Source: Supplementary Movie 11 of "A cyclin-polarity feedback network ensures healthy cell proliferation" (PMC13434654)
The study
The authors use budding yeast (Saccharomyces cerevisiae) to ask how cell polarity and the cell cycle are coordinated. They work with a mutant, bem1lip cdc24lip, in which two activators of the polarity GTPase Cdc42 (Bem1 and Cdc24) carry mutations in their membrane-lipid binding sites.

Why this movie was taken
It compares two versions of the G1 cyclin Cln2 in this mutant. Panel A: cln2-24A, with 24 phosphorylation sites changed to alanine to block phosphorylation. Panel B: cln2-24D, the same sites changed to aspartate to mimic it. Green is the sfGFP-tagged cln2; magenta is Pus1-mCherry, which marks the nucleoplasm; overlap appears white. Grey is the transmitted-light image. Cells were arrested in G1 with alpha-factor, treated with auxin to degrade the functional Bem1 copy (AID system), then released into the cell cycle. Images are maximum-intensity projected z-stacks. The printed clock is hours:minutes, 00:00 to 02:30; 16 frames, so about 10 min apart if evenly spaced. Scale bar probably 5 µm, as in the matching figure.

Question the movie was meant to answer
Where in the cell is each cln2 version found, how much is there, and how do these change over time?

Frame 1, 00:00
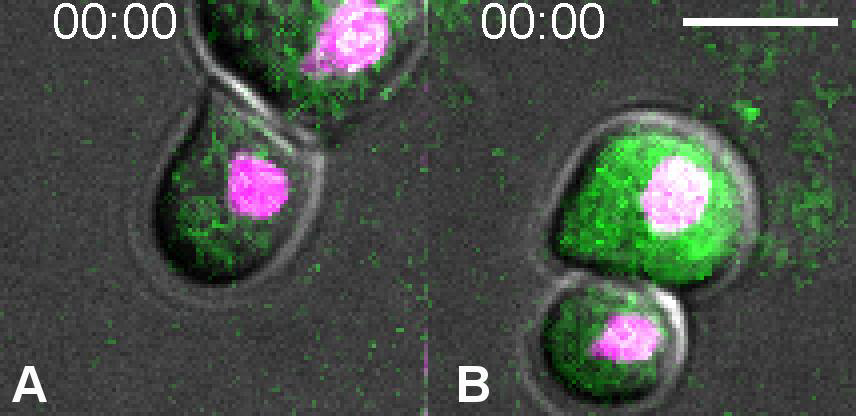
Budding yeast commit to division when the G1 cyclin Cln2 activates the kinase Cdc28 (Cdk1). This amplifies the G1/S transcription programme and helps Cdc24 and Bem1 build the Cdc42 patch that directs budding. In wild-type cells, phosphorylation marks Cln2 for SCF-Grr1-mediated destruction and affects whether it sits in nucleus or cytoplasm. Here, with functional Bem1 degraded by auxin, the remaining Bem1 and Cdc24 bind membrane lipids poorly, so polarity should be compromised. Comparing 24A with 24D asks whether phosphorylation at these sites controls Cln2's amount and location under that stress.

At time zero the cells look like G1 cells: each has one Pus1-marked nucleus and none has an obvious new bud. The tapered cell in A may retain its pheromone-induced shape, and its larger, partly visible neighbour has a nucleus drawn to a point, as pheromone arrest can produce (PMC10298490). The tapered cell holds little cln2-24A in either compartment, while the neighbour already has clearly more in its nucleus than in its cytoplasm. In B, the larger cell has abundant cln2-24D throughout, only slightly higher over the nucleus; its smaller partner has much less, with its nucleus above its cytoplasm. Cells therefore start unequal, perhaps because they escape arrest at different times, so this frame alone cannot separate the mutants. Projection also places cytoplasmic cyclin over the nucleus, so overlap may overstate nuclear cyclin.

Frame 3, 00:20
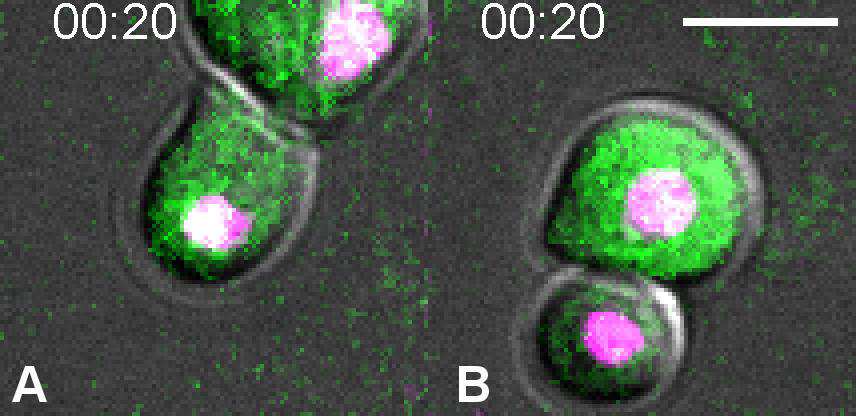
The tapered 24A cell has apparently switched on cyclin accumulation, and the protein is concentrating in its nucleus. cln2-24A stays scarce at 00:10, then by 00:20 rises clearly in the cytoplasm and more strongly over most of the Pus1-marked nucleoplasm, to nearly twice the surrounding level. Projection alone cannot explain that excess. The larger neighbour behaves alike, its nucleus brightening by 00:20 and staying above its cytoplasm, so nuclear concentration of 24A is not peculiar to one cell. New synthesis as the G1/S programme turns on, followed by import, probably accounts for the abrupt rise; in wild-type yeast, Cln1 and Cln2 feed back on their own transcription (PMC2797597). One side of the tapered cell's nucleus holds less cyclin, perhaps an excluded subregion or nuclear movement between channel exposures.

The large 24D cell keeps abundant cyclin in its cytoplasm, while its nuclear signal slips slightly and no longer exceeds the cytoplasm. This fits phosphomimetic charge favouring export or limiting import. Its small partner instead loses cln2-24D, including about a third of its nuclear signal, suggesting that turnover exceeds synthesis there. No cell has an evident bud yet.

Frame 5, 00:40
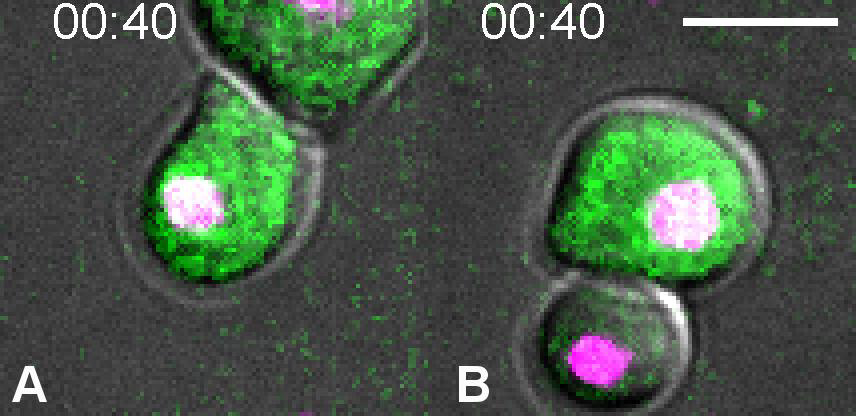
The tapered cell's cln2-24A pool has climbed to its highest level so far and now fills the cytoplasm as well as the nucleus. The cytoplasmic rise is largely over by 00:30 and has levelled off by 00:40, when the nuclear signal also dips slightly while staying about half again above the cytoplasm. Synthesis and loss have therefore come close to balance. Synthesis feeding both compartments explains the spread better than nuclear export, which should have depleted the nucleus. Blocking these phosphosites probably slows SCF-Grr1 turnover, as mutating Cln2's Cdk sites does elsewhere (PMC5221467), though a normal G1/S pulse could look similar this early. The lopsided nuclear gap seen at 00:20 has mostly filled, making a large, fixed excluded region less likely.

The large 24D cell still holds abundant cytoplasmic cyclin, and its nuclear overlap is slightly stronger at 00:40, so the earlier weakening was probably fluctuation, not progressive export. Its small partner's nucleus shows almost no cln2-24D, and its cytoplasm very little, so the phosphomimetic does not accumulate in every cell. No bud is evident, consistent with impaired polarity but still early enough for simple delay.

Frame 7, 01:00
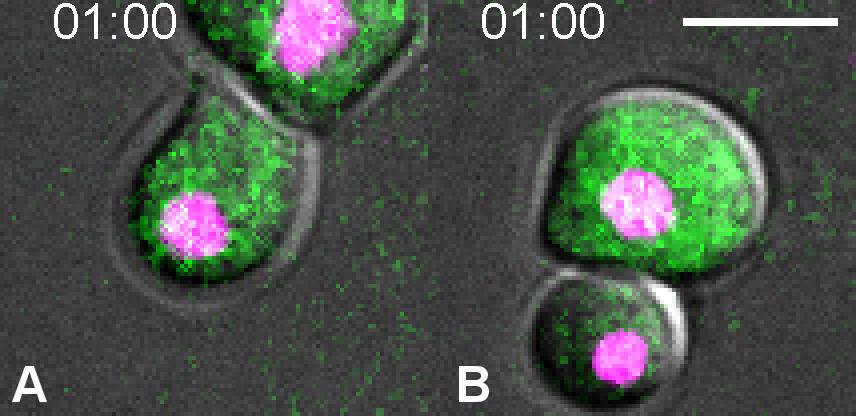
The tapered cell has switched from accumulating cln2-24A to losing it. Nuclear and cytoplasmic cyclin thin modestly by 00:50 and clearly by 01:00, when both stand near half their peak and the nucleus still exceeds the cytoplasm by about a third. Parallel loss from both compartments points to net turnover rather than export, which should have enriched the cytoplasm. G1/S transcription has probably subsided while degradation continues; in wild-type yeast, B-type cyclin activity represses SBF, the factor that drives CLN2 (PMC2797597). This weakens my 00:40 suggestion of slowed turnover: 24A looks more like a pulse, though its decay rate cannot be separated from falling synthesis. The larger neighbour's cytoplasmic cyclin also declines, and its nucleus, now more fully visible, has lost its early excess and holds about as much as its cytoplasm.

The large 24D cell keeps abundant cytoplasmic cyclin and a comparable nuclear signal, both only slightly weaker, while its nucleus moves toward the cell centre. If imaging was matched, this persistence argues against bleaching as the main cause in A. Its small partner's cytoplasm stays cyclin-poor, but its nuclear signal has begun to rise by 01:00. Still no bud is evident, so the 24A rise and fall occurred without visible budding.

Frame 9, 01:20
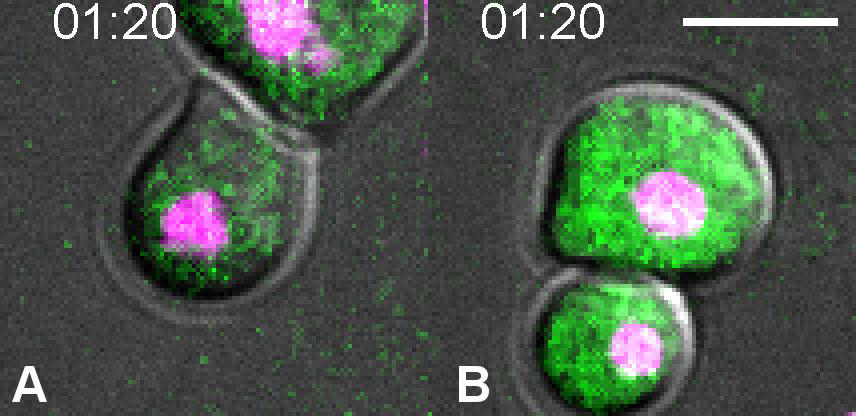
The small 24D cell has now switched on cyclin accumulation, nearly an hour after the tapered 24A cell. Its cytoplasmic cln2-24D roughly doubles by 01:10 and nearly doubles again by 01:20, while the nuclear signal, already edging up at 01:00, doubles over the same interval. This probably marks its own late G1/S transcription pulse, so the low level I noted at 00:40 reflected delay, not an inability to accumulate the phosphomimetic. The nucleus leads here too, exceeding the surrounding cytoplasm at 01:10, so 24D can evidently enter it. By 01:20 the cytoplasm is catching up, and the nuclear excess stays smaller than the one cln2-24A showed at 00:20, which fits weaker nuclear retention of 24D. The large 24D cell still holds its abundant pool, with its nucleus at or slightly below the cytoplasmic level.

The tapered 24A cell keeps losing cyclin. Its nuclear signal falls to under a third of its peak and no longer stands clearly above the thin cytoplasmic signal, so its pulse is nearly over. Its larger neighbour holds a modest, steady level and shows a small Pus1-marked lobe beside the nucleus. Because that nucleus was already pointed at 00:00, the lobe need not be new or mitotic. No bud is evident.

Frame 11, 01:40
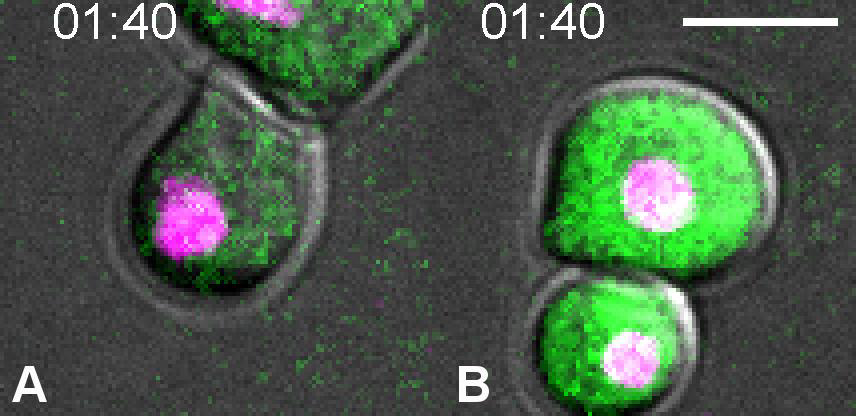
The 24D cells keep adding cyclin while the tapered 24A cell stays near the end of its pulse. The large 24D cell's already abundant cytoplasmic pool rises through 01:30 and again by 01:40, so it is still gaining cyclin rather than just holding a stable pool. Its small partner rises proportionately more, by about a third. Synthesis therefore outpaces loss, perhaps because Clb-Cdk1 has not shut off G1/S transcription, or because aspartate mimics the Grr1 degron poorly and slows turnover. The large cell's nucleus does not quite keep pace, dipping below its cytoplasm at 01:30 and only partly recovering by 01:40. In the small cell the nucleus's early lead has gone and the two compartments are about equal. As the pools grow, the phosphomimetic therefore builds up mainly in the cytoplasm.

The tapered cell retains only sparse cln2-24A, spread through cytoplasm and nucleus with no clear preference left. Its nucleus rounds up and by 01:40 has a dimmer Pus1-marked cap, which could be nuclear growth or an early protrusion. The neighbour's nucleus has moved mostly out of view, so its lobe's fate is unclear. Still no cell shows a bud, so even sustained cln2-24D has not produced visible budding.

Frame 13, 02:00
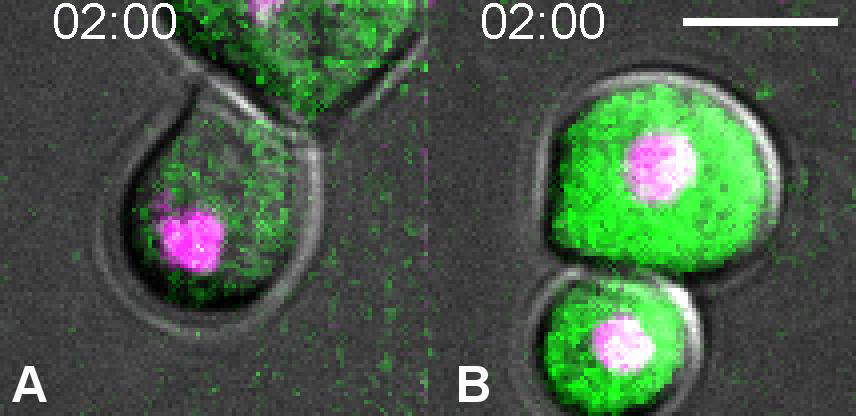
The large 24D cell now holds visibly more cyclin in its cytoplasm than over its nucleus. By 01:50 the nucleus stands out as a cyclin-poor disc at about two thirds of the surrounding signal, and at 02:00 it is still at roughly three quarters while the cytoplasm edges up. Because a maximum projection lays cytoplasmic cyclin over the nucleus, the real deficit is probably deeper. Net export, poor import or faster nuclear turnover could each produce it; the expected effect of phosphomimetic charge on nuclear retention fits. The small partner roughly holds its pool, suggesting that its pulse is nearing a plateau, and its nucleus stays level with or slightly above its cytoplasm, so the cytoplasmic bias is not equal in both cells.

The tapered cell stays near its floor, with its little remaining cln2-24A no scarcer in the nucleus than in the cytoplasm, while the dim Pus1-marked cap narrows into a side lobe set off by a notch. This favours a nuclear protrusion over simple growth. In other yeast work, mitotic delay expands the envelope into flares beside the nucleolus, and pheromone alone gives bilobed nuclei (PMC10298490), so a lobe does not by itself mark mitosis. The neighbour's nucleus also shows a small lobe at 01:50. No bud is visible.

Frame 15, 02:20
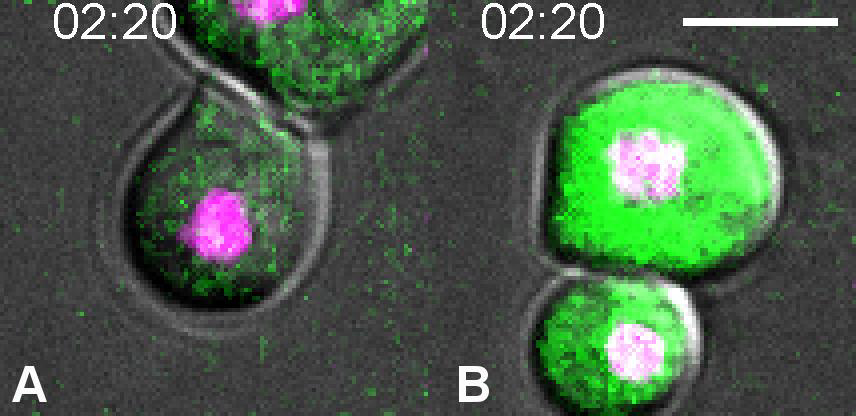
The large 24D cell is still gaining cyclin while its small partner has probably passed its peak, so the phosphomimetic can build up for over two hours in one cell but not equally in both. Cytoplasmic cln2-24D in the large cell rises again by 02:10 and becomes nearly uniform by 02:20, with more than half of the cytoplasm around the nucleus at display saturation, so further increases may be hidden. Its nucleus stays below this level at both times despite the clipped cytoplasm, so the cytoplasmic bias persists. The small partner's cytoplasm thins modestly, mostly on one side, where a vacuole may exclude the protein; its nucleus stays about level with the cytoplasm. The large cell's nucleus becomes irregular by 02:20.

The tapered cell stays near its floor in both compartments, so no second cln2-24A pulse has begun. Its nucleus shifts toward the cell centre by 02:20, perhaps pulled by cytoplasmic microtubules. The side lobe is gone at 02:10 and only a small nub shows at 02:20, weakening the idea of a stable mitotic-delay flare; a rotating or transient protrusion fits better. No bud is evident.

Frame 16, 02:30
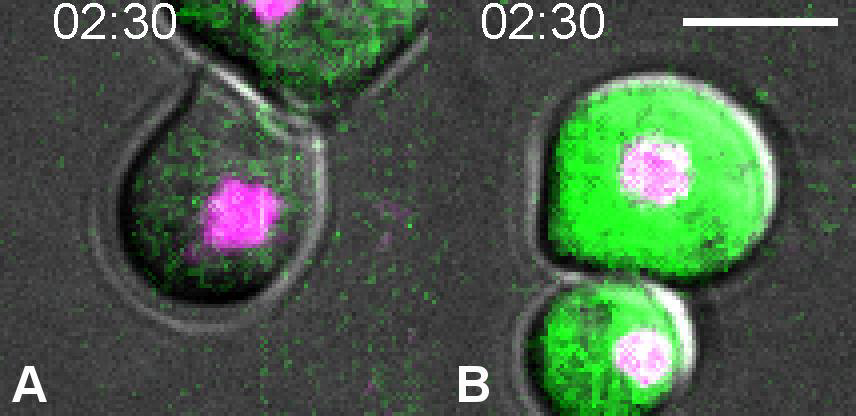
The two variants end the movie in opposite states: the 24D cells still hold abundant cyclin, while the tapered 24A cell has nearly run out. Its cln2-24A thins slightly further in cytoplasm and nucleus alike, so no second pulse appears by 02:30. That nucleus moves away from the cell's rear and becomes broader and angular, with a faint Pus1-marked tail on the side of the earlier nub. The envelope is evidently being deformed, perhaps by microtubule forces, but nothing shows division.

The large 24D cell stays near display saturation in its cytoplasm, and its nucleus, compact again, remains the cyclin-poorer compartment. Its small partner roughly holds its level, still somewhat below that at 02:00, with a cyclin-poor patch that is probably a vacuole.

These cells suggest that 24A concentrates in the nucleus strongly but briefly, while 24D can enter the nucleus yet builds up mostly in the cytoplasm and persists, both without visible budding. With so few, unsynchronised cells, stability cannot be separated from ongoing synthesis.

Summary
Cln2 normally drives G1/S by activating Cdc28, and phosphorylation affects its destruction and location. In this polarity-compromised mutant, the tapered 24A cell starts cyclin-poor, concentrates cln2-24A in its nucleus by 00:20, fills its cytoplasm by 00:30 and plateaus to 00:40. It then loses both pools in parallel, to about half by 01:00 and a third or less by 01:20, and stays low through 02:30. The larger 24A neighbour is also nucleus-enriched from 00:00 to 00:20, then evens out and declines less completely.

The large 24D cell starts cyclin-rich and accumulates more, nearing display saturation by 02:20, while its nucleus falls below its cytoplasm, clearly from 01:50. Its small partner falls to almost nothing by 00:40, rises sharply by 01:20 and remains high. Late entry into G1/S transcription probably explains that delay. No cell visibly buds, so cyclin rises without completing polarised growth. Failure to shut off CLN2 transcription, slow degradation, or both could sustain 24D, whereas 24A's fall suggests that these phosphosites are not essential for cyclin loss.

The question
The movie answers largely for location. cln2-24A is strongly nuclear during its pulse: nearly twice the surrounding cytoplasm at 00:20 and still above it to about 01:10. cln2-24D becomes cytoplasm-enriched in the large cell, its nucleus at two thirds to four fifths of the surrounding signal from 01:50. Projection would hide such a deficit, so it is convincing. 24D is not barred from the nucleus, because the small cell's nucleus leads modestly as its pulse begins, then evens out.

For amount, 24A is transient and 24D persistent. The tapered cell's peak briefly matches the large 24D cell's level at that time, if display was matched. In the companion movie, unmodified Cln2 in a severely unpolarised cell stays high from about 00:40 to beyond 03:00, roughly equal in nucleus and cytoplasm. Persistence is therefore not unique to 24D. Few cells and unequal timing still prevent firm conclusions about stability.

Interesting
First, the cells enlarge without budding: the tapered cell's rounded end and the large 24D cell each widen by about a third between 00:00 and 02:30. Growth probably spreads over a broad surface because Cdc42 cannot form a stable patch. I am confident of the growth, less of its cause. Imaging a Cdc42-GTP reporter while measuring volume would test this.

Second, 24A disappears sooner than 24D, although mutating Cln2's Cdk sites stabilises it and nuclear Cln2 is the more stable pool (PMC5221467). A likely resolution is that nuclear 24A speeds the cell past G1/S, so its own transcription shuts off earlier. This is a guess with low to moderate confidence; a CLN2-promoter reporter with a cycloheximide chase would separate synthesis from decay.

Third, nuclei change shape. The 24A neighbour's is pointed at 00:00 and lobed at 01:20, and the tapered cell's shows a side lobe around 02:00. Pheromone-induced shape, envelope expansion during mitotic delay and microtubule pulling are all possible (PMC10298490 describes the first two). No nucleus divides here, though in a companion movie an unbudded 24A cell separates its spindle poles to opposite ends by 02:15, earlier than a 24D cell. Confidence is low; envelope, nucleolar and spindle markers would distinguish these.

